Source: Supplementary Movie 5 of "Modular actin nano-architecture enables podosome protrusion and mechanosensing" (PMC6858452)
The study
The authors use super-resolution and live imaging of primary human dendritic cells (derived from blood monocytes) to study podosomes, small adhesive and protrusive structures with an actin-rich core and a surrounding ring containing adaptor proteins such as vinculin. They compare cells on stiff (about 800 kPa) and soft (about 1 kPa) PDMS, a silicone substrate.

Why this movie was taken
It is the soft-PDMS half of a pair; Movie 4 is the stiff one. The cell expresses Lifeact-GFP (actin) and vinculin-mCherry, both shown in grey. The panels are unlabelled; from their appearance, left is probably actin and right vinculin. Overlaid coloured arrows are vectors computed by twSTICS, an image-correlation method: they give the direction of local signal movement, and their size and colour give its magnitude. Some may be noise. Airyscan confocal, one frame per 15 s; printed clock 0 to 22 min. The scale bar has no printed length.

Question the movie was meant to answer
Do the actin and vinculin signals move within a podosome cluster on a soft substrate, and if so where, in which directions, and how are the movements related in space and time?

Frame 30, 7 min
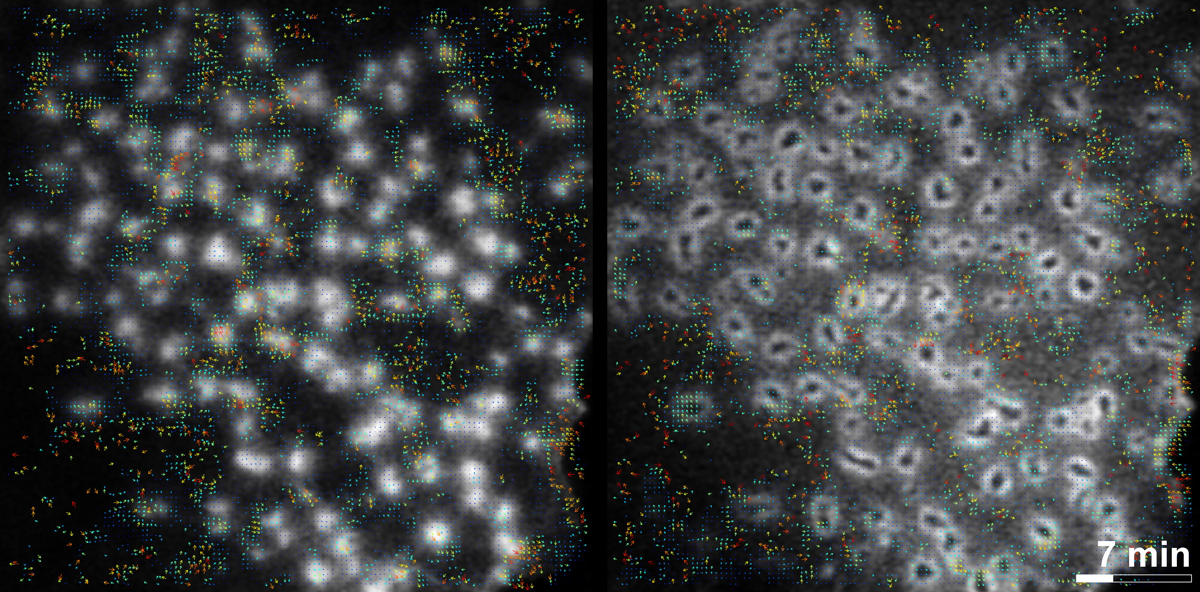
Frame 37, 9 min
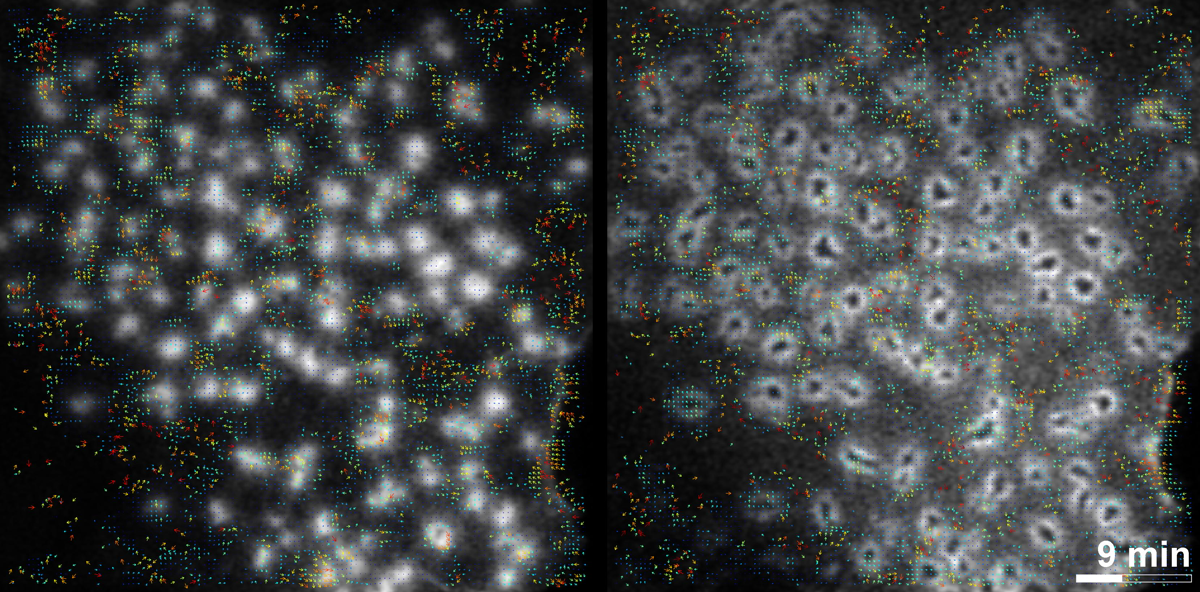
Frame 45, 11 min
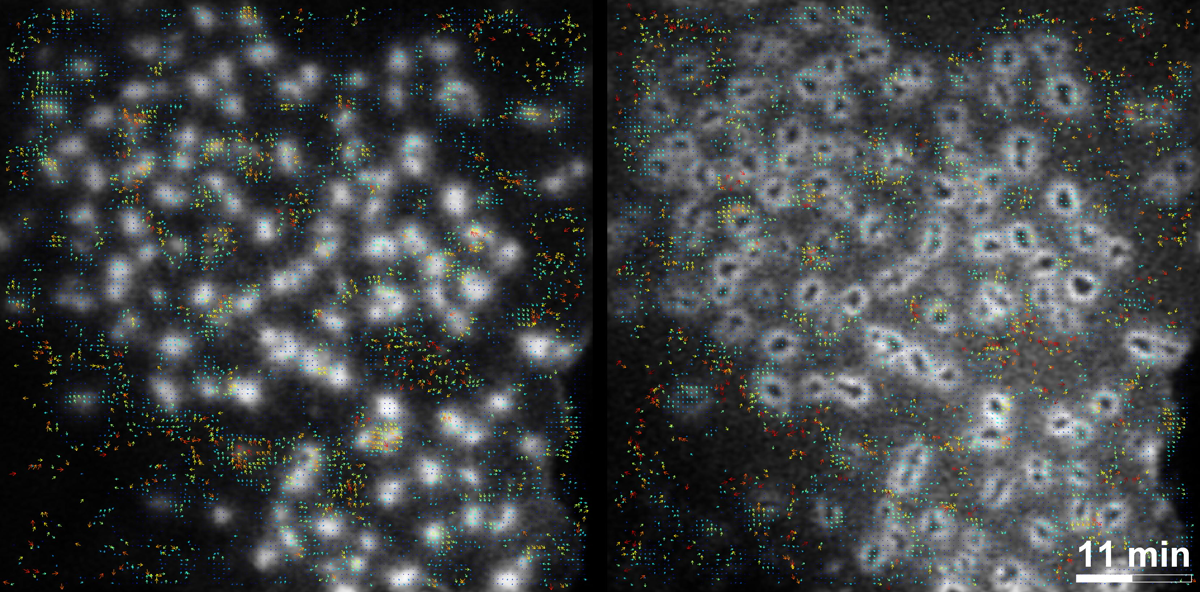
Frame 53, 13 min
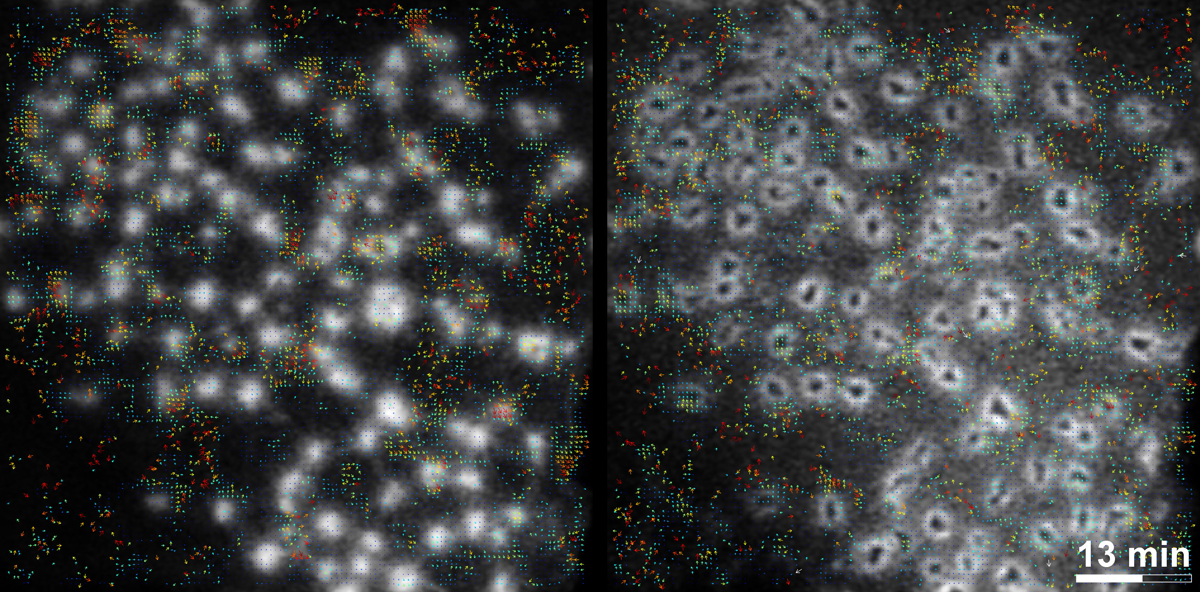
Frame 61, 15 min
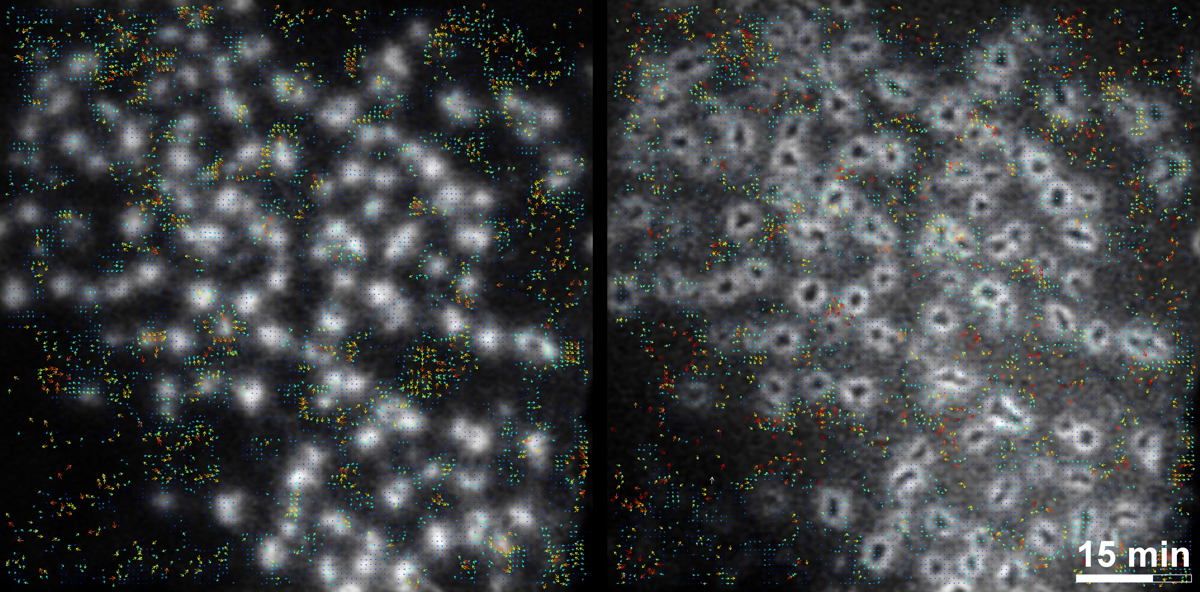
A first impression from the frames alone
Some large cores hollow out from the centre and become actin rings before they split or dissolve. Frames show compact Lifeact cores turning into annuli with a dim centre (clearest at frames 37-39 and 55-61), with long actin vectors gathering on the core around that time. Note 11 describes another core opening into a patchy circle. Podosome cores are usually pictured as growing and shrinking as solid columns. Inference: the oldest, central actin may depolymerize first while the rim still polymerizes, like an excitable actin patch with a refractory centre. This would give fission a mechanism, with an annulus breaking into puncta, and could explain diverging vectors without any transport between podosomes.

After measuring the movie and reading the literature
Two podosome cores emptied from the middle first
In one immune cell on a soft surface, two measured actin pillars that it uses to grip and probe lost actin signal from the centre before the rim, became small rings for one to three minutes, and were each followed by a compact pillar on one side of the ring.

What could not be tested comes first. There is one focal plane, no marker of actin polymerization or of the inner core module, and only one cell on soft silicone. The one independent cell, on stiff silicone, gave no clean case. The cause is therefore open.

What is seen is clear in two cores. Movie 3 is the same cell without arrows; each Movie 5 frame matches the single Movie 3 frame five later. There, core A grows and then darkens in the middle. At a fixed centre it falls from 253 to 169 in five frames (75 s) while the rim falls only from 223 to 211 and total actin by about 8%. Core B, near the margin, loses centre signal from 250 to 161 while its rim and total actin stay level. Neither uniform dimming nor whole-field defocus would do this, and field sharpness is steady.

The outcome differs from the first reader's wording. Core A neither splits nor dissolves: a smaller core forms on one side of the ring within about a minute and regrows. Core B breaks into two pieces; one becomes bright and the other fades, and vinculin fills the former centre. Breakup is thus 1 of 2.

Several measurements count against a broad claim. Most neighbours of A dim in the same minutes, so a local change in height or activity is possible. The rims never brighten. Of nine loosely detected rings in this cell, about three began as clear solid cores. The strictest detector kept one ring here and seven in the stiff cell; a later one linked four of 15 rings to solid parents here and two of 41 in the stiff cell, and it missed B. Core size did not matter detectably (p=0.17, n=4). The late core began bent, and a multi-lobed patch is better read as merged cores separating.

My best guess is that the inner part of the core turns over before the outer part, using the two modules that the source paper describes. A centre that shortens or leaves the focal plane is the main rival. A refractory centre with polymerization at the rim goes beyond the data. Arrows should not be used for timing.

The parts of the source paper that I read attribute flows to vertical oscillations and do not mention hollow cores; Supplementary Figs 6 and 14 were not viewed. The nearest paper opened names splitting and merging of cores, leaving the ring intermediate as new. Literature searches and keyword readings found no report of it, which is not proof of absence.

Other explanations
1. Arrow overlay or time averaging: rejected.
2. Whole-field defocus: unlikely; field mean 56.5-57.2 and sharpness stable at M3 f35-51.
3. Centre shortening or withdrawing from the plane, alone or in the local downturn seen around A: about 0.35, and not excludable with one plane. Against whole-core retraction: the rim holds while the centre falls in both cores.
4. Unresolved cluster of small cores drifting apart: about 0.15 for A (round, one vinculin ring), 0.3 for B (it broke into two, and vinculin then filled the middle). The patch at M5 f49-56 has several vinculin holes and is better read as merged cores separating. Random spots gave 0 detections per frame against 0.53 observed, but that null does not model clustering or splitting.
5. Display clipping: flattens the core before hollowing, cannot create the dip.
6. Lifeact leaving the centre without filament loss: not testable here. The group's 2016 paper compared Lifeact-GFP and actin-GFP vector maps only.

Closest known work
Nearest opened: PMC5062568 (by keyword), DC podosome clusters. Same: it names splitting and merging of cores, formation and dissolution, and intensity fluctuations. Left as new: a ring-shaped intermediate with the centre lost first, in 2 measured cores.
PMC6858452 (source, opened by keyword): static two-module core; no centre-first loss over time found.
PMC10202956 (opened by keyword): model of height oscillations and waves; nothing on hollowing returned. Height change is the main rival here.
PMC9329332 (opened by keyword): hourglass actin core of phagocytic podosomes; relevant to focal-plane effects; no hollow phase returned.
PMC5765046 (not opened; search abstract only): fission of many-podosome rosettes, a different scale.
PMC5802837 (not opened; search abstract only): podosome oscillation and turnover in macrophages.

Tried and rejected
1. Tracker-centred hollow index: 0 events in both cells. It missed A, which is obvious by eye, so it is invalid and not a negative.
2. First parent-core rule: linked no parent, not even for A, because clipped cores are flat-topped; loosened in a check, which still missed B. Rates are therefore unreliable.
3. 'Large cores hollow': not supported (p=0.17, n=4).
4. Random-position null: 0 rings, weak because it ignores clustering and splitting.
5. Stiff against soft rate comparison: dropped. The stiff cell has more raw rings (41 against 15), mostly gaps among small cores; one cell per stiffness.
6. Ring breakup as a general route to fission: 1 of 2 measured cores, so not claimed.

